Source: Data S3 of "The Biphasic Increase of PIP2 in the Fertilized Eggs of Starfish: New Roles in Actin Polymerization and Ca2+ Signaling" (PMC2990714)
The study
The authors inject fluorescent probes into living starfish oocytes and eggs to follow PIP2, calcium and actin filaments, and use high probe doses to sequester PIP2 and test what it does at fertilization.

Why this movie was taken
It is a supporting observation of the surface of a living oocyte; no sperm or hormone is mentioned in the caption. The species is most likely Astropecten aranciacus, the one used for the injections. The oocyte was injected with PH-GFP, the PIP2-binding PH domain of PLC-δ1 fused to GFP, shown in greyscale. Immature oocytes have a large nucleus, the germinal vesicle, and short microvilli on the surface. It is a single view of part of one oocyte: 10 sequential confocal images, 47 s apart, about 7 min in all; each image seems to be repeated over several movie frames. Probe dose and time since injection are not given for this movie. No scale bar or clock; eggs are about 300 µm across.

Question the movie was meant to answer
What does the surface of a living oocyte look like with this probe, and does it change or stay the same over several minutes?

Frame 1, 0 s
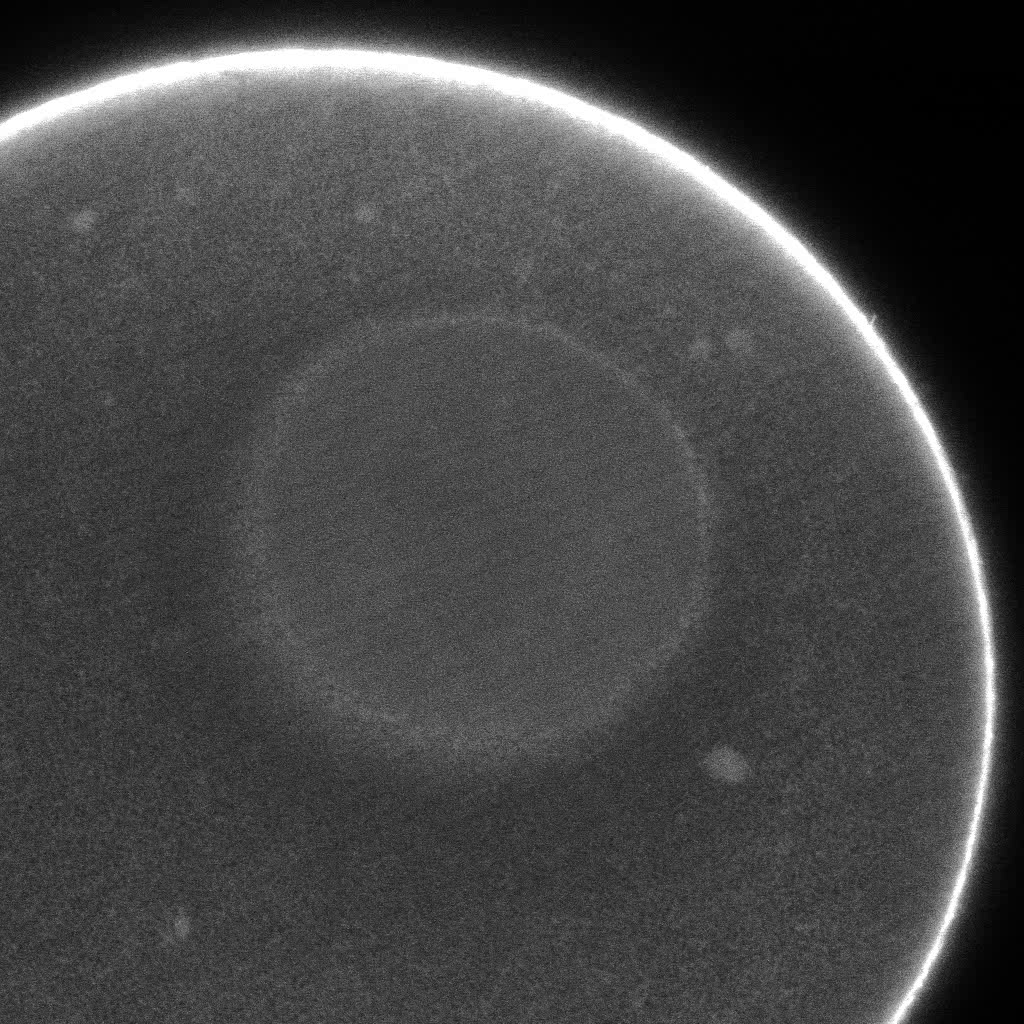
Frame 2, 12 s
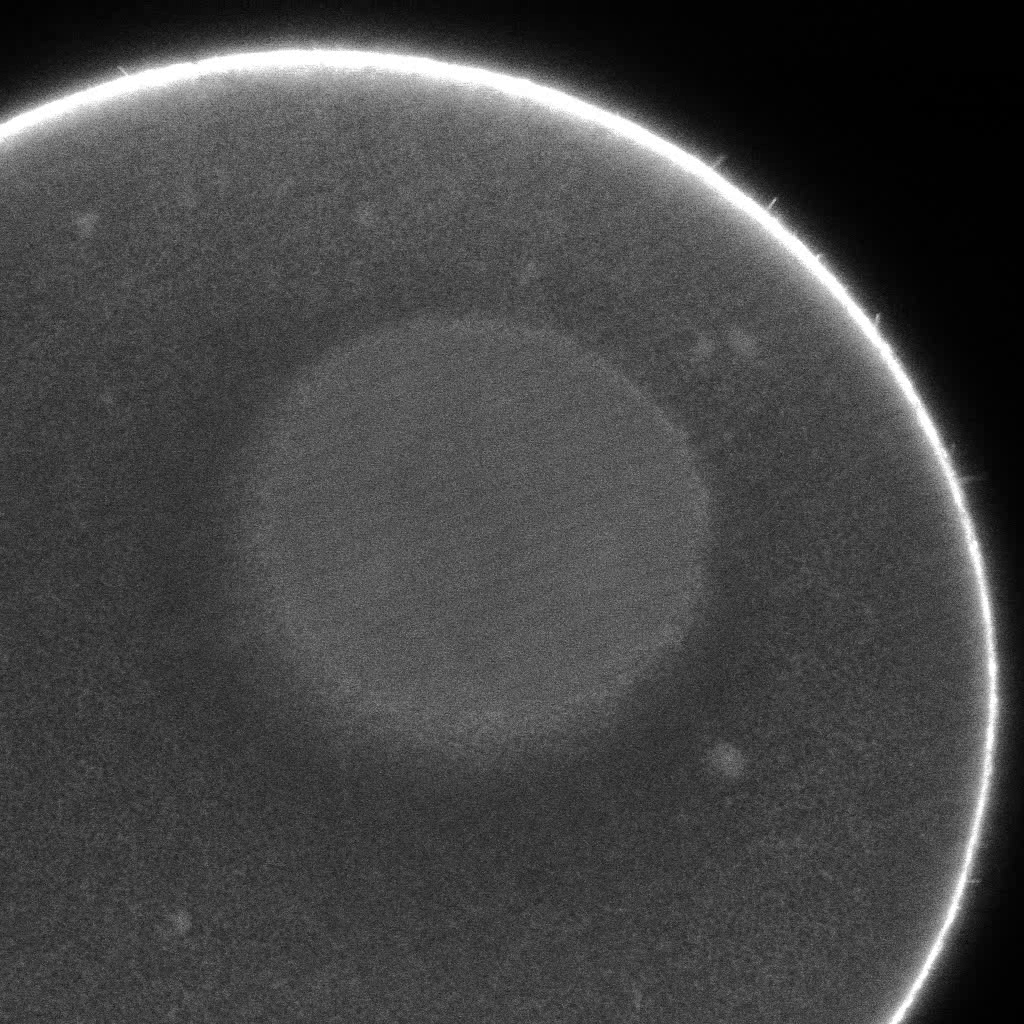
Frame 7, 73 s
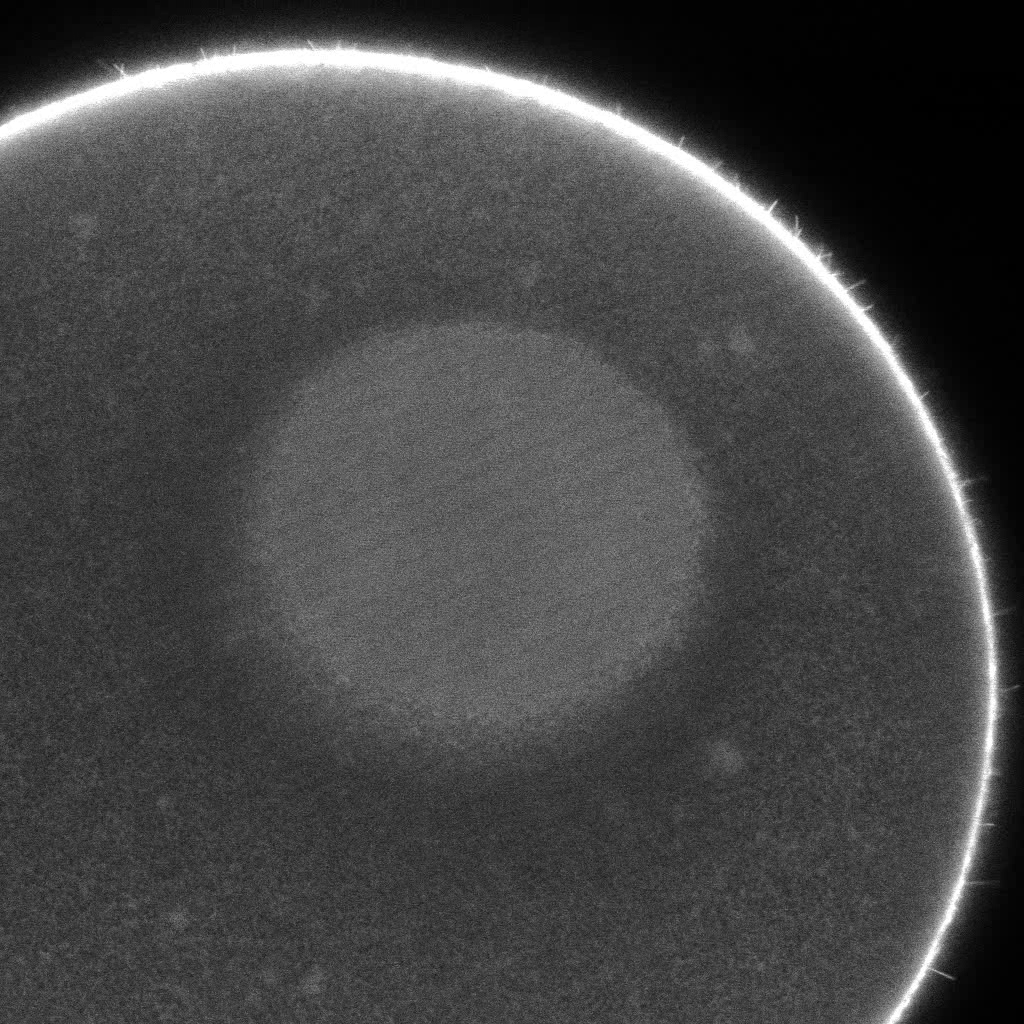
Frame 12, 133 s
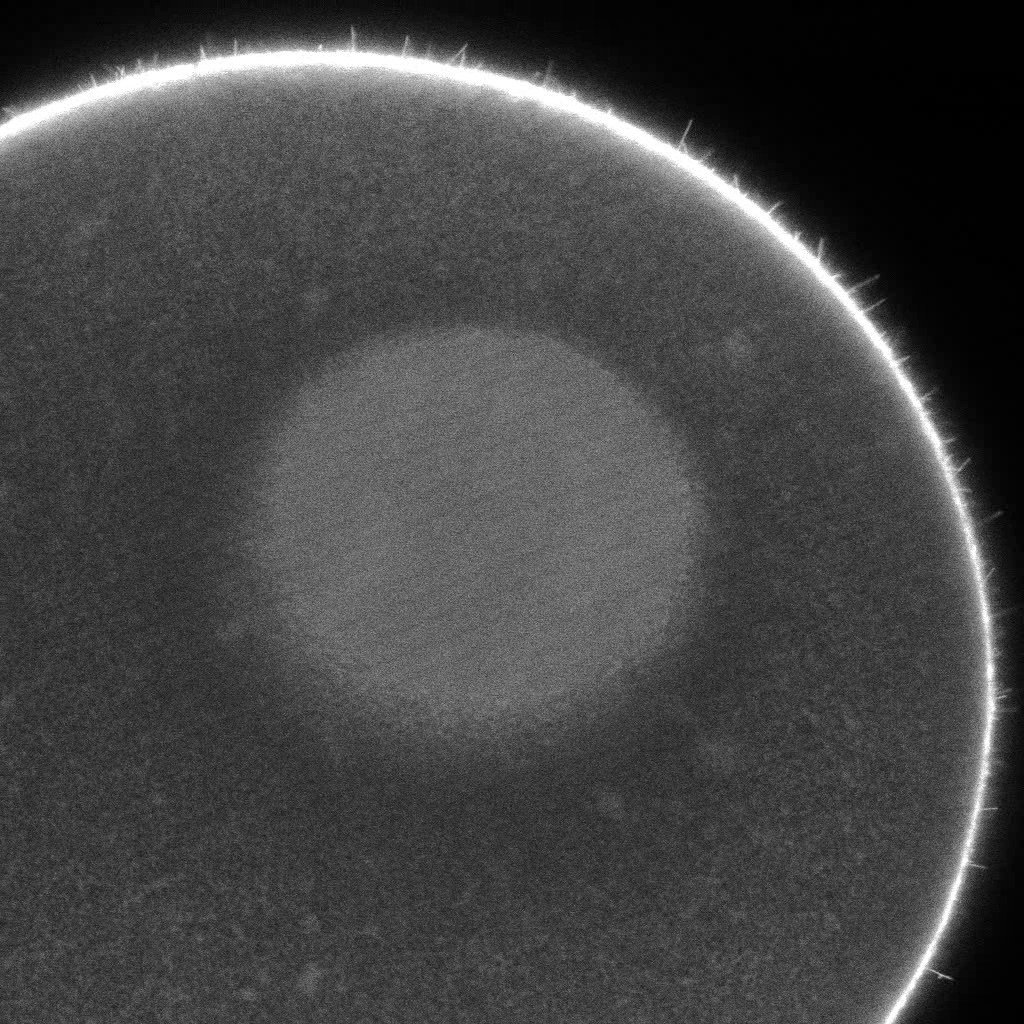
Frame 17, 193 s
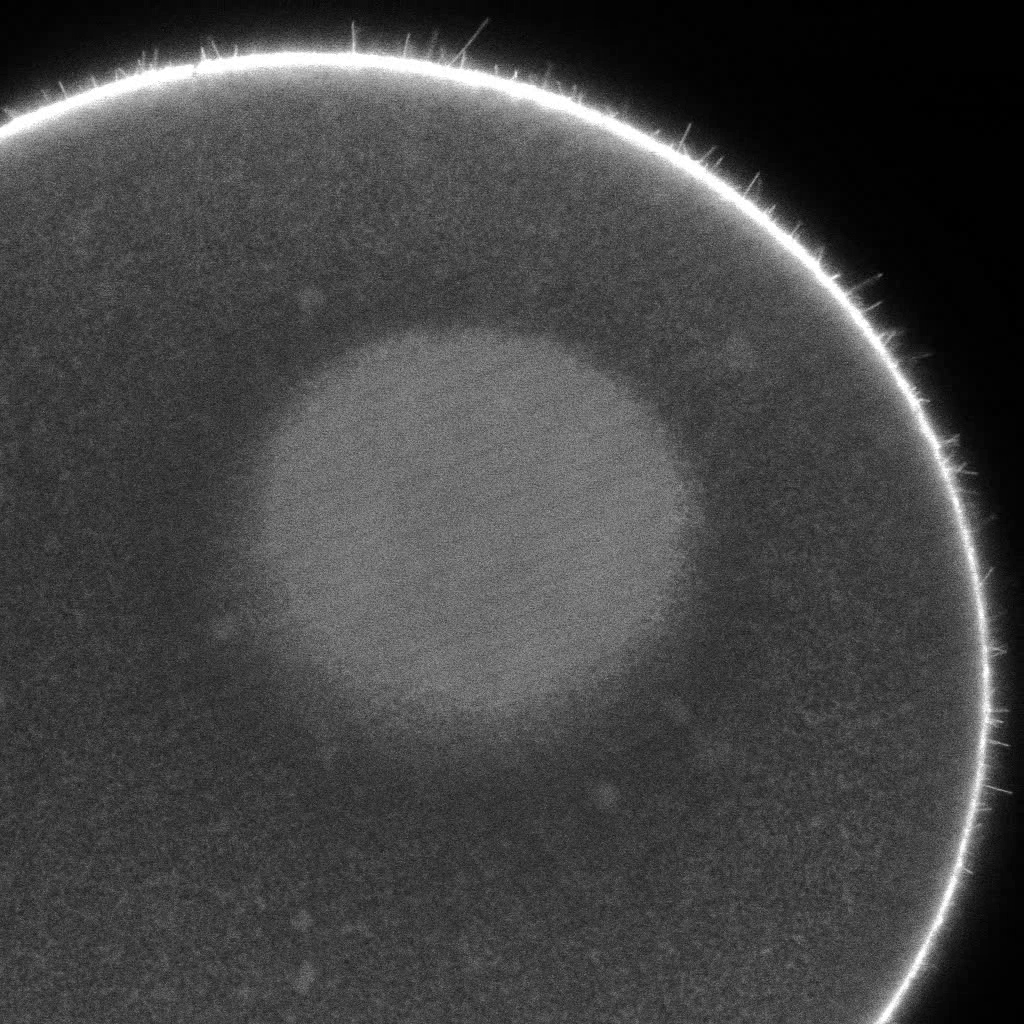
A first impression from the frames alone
A nearly smooth immature oocyte becomes covered in PH-GFP-bearing spikes within about four minutes, with no stated stimulus. Seen: the rim carries one to three raised spikes at 0 s, scattered spikes by 73 s and about 40 by 242 s. The glare outside the rim stays constant, so unmasking is a poor explanation. Several spikes lengthen from nearly fixed bases. Known: immature starfish oocytes have short microvilli, and 1-methyladenine is reported to induce transient actin spikes before nuclear breakdown. Inference: the oocyte was caught switching state. Candidates are recovery from injection, probe crowding or PIP2 masking altering the cortex, a light response, or undeclared early maturation. The background describes a surface observation and gives no cause for this onset. A slow focus change could inflate the count.

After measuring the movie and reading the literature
Surface spikes come and go on one egg
In the one immature starfish egg filmed, visible surface spikes rose from about 3 to about 50 in under five minutes and then fell by half, which looks like a single passing burst, but the view also shifted or the egg shrank during the rise, and the trigger is untested.

What cannot be tested comes first. This is one oocyte, in one plane, without a z-stack, an uninjected control or a stated delay after injection. The paper's other movie is a mature egg at fertilization. Cause and repetition are therefore untested.

An immature starfish oocyte is expected to carry very short microvilli. Here the first image shows 3 raised spikes on the visible rim; counts over ten images are 3, 7, 23, 34, 35, 47, 51, 50, 37 and 24. All five rim sectors rise and then fall. The first reader was right about the rise but missed the fall, and the printed times are distorted by uneven frame repeats.

Spikes as bright as the later ones were not hidden by glare at the start: pasted onto the first image, 46 of 51 were recovered. At half brightness only 23 of 51 were, so faint spikes could be missed.

Focus is the serious doubt and I cannot remove it. The oocyte outline shrinks from 659 to 635 px and the nucleus from 236 to 184 px; one shared focus shift fits both, though with many free parameters. The rise coincides with the fastest change, and growth of individual spikes then is not significant (39 grew, 26 shrank). The fall is safer: spikes halve from 329 to 423 s while the oocyte radius stays at 635 px, and survivors mostly shorten (26 against 6, p = 0.0005). Even then the nucleus shrinks a little and the fitted centres move about 10 px. I put a real burst at 0.62, focus at 0.28 and steady fluctuation at 0.10.

As to trigger, the probe was still spreading through the cytoplasm and entering the nucleus, and the paper says labelling takes 5-10 min. I infer filming soon after injection, so recovery from injection or sudden PIP2 binding is likeliest. Hormone also produces spikes within 1-2 min and its absence is only unstated, not shown. The observation supports a change of state; it does not support any one of the reader's causes.

The paper already reports the moving spikes, as 'highly dynamic microvilli, continually fluctuating'. What remains is the measured bare start, peak and decline, which I did not find plotted or described. It is a modest addition to a known behaviour. A z-stack series at set delays after injection, with a neutral membrane dye beside the PIP2 probe, would decide it.

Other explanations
Probabilities of main cause; injection and hormone below are triggers within 'real burst'.

1) Focus or tilt change into a spikier then poorer level (0.28). For: nuclear and oocyte heights computed from an equatorial start correlate at 0.99 and a common shift fits to about 1 px; nuclear blurring; almost no cytoplasmic spots persist beyond three images; the rise falls in the fastest phase. Against: needs a spike-rich ring along the whole visible arc; the fall comes when the oocyte radius has stopped changing; glare profile barely changes. Actual shrinkage could also reduce both outlines, but 3.7% for the cell against 22% for the nucleus is not proportional.

2) Steady fluctuation, as the authors say (0.10). For: 26-58% of spikes are lost per step from 94 to 376 s and 73% at the last. Against: a smooth rise and fall in 5 of 5 sectors. But seven minutes cannot exclude one cycle of repeated fluctuation.

3) Undeclared 1-methyladenine response (0.15, as trigger). For: spikes appear 1-2 min after hormone; apparent nuclear shrinkage. Against: no hormone mentioned; part of the nuclear edge stays sharp; hormone spikes are said to last to nuclear breakdown.

4) Light response (0.05, as trigger): untested.

5) Glare masking (under 0.05): 46 of 51 recovered, but 23 of 51 at half brightness.

6) Calcium rise alone: in the same species ionomycin retracts microvilli, so not favoured.

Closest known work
Nearest: PMC2990714 (source, opened). Same movie and same moving spikes, called continual fluctuation. Left as new: the count of a nearly bare start, a peak near 282-329 s and a halving by 423 s.

PMC7158055 (opened, passages). Spike-like actin projections appear 1-2 min after 1-methyladenine and disappear at nuclear breakdown. Same: rapid spikes on immature starfish oocytes. Differs: hormone-triggered; here no hormone is stated and the fall occurs with a nucleus still visible.

Schroeder 1981 and Schroeder & Stricker 1983: not opened (not found in this index); seen only in the reference list of PMC2706993.

PMC2706993 (opened, passages). GTPγS injection: cortical actin hyperpolymerization back to normal after 15 min. Differs: active drug, no surface spikes in the passages read.

PMC3377674 (opened, passages). Ionomycin retracts microvilli in A. aranciacus oocytes: opposite direction.

PMC6679585 (opened, passages). In C. elegans zygotes PH-labelled domains are filopodia. Same: a PH probe reveals membrane shape; differs in organism and context.

PMC10669828 (opened, passages). DTT alters microvilli of A. aranciacus oocytes; no burst in the passages read.

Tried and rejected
Looser thresholds gave up to 70 negative peaks and were replaced by a fixed 5-SD threshold. Codec repeats were removed by using the last copy of each image. Glare masking was rejected by pasting spikes, with the half-brightness limit noted. 'Spikes lengthen from fixed bases' as a population trend was rejected: 39 grew, 26 shrank, p = 0.14. A travelling wave from the right flank was rejected: only 7 spikes at 47 s. Nuclear breakdown was not shown. A focus-speed estimate from spots or from the common-shift model was not reliable (fit at its bounds). Change in count does not correlate with outline change (Spearman 0.16, p = 0.68), so it neither proves nor excludes focus.

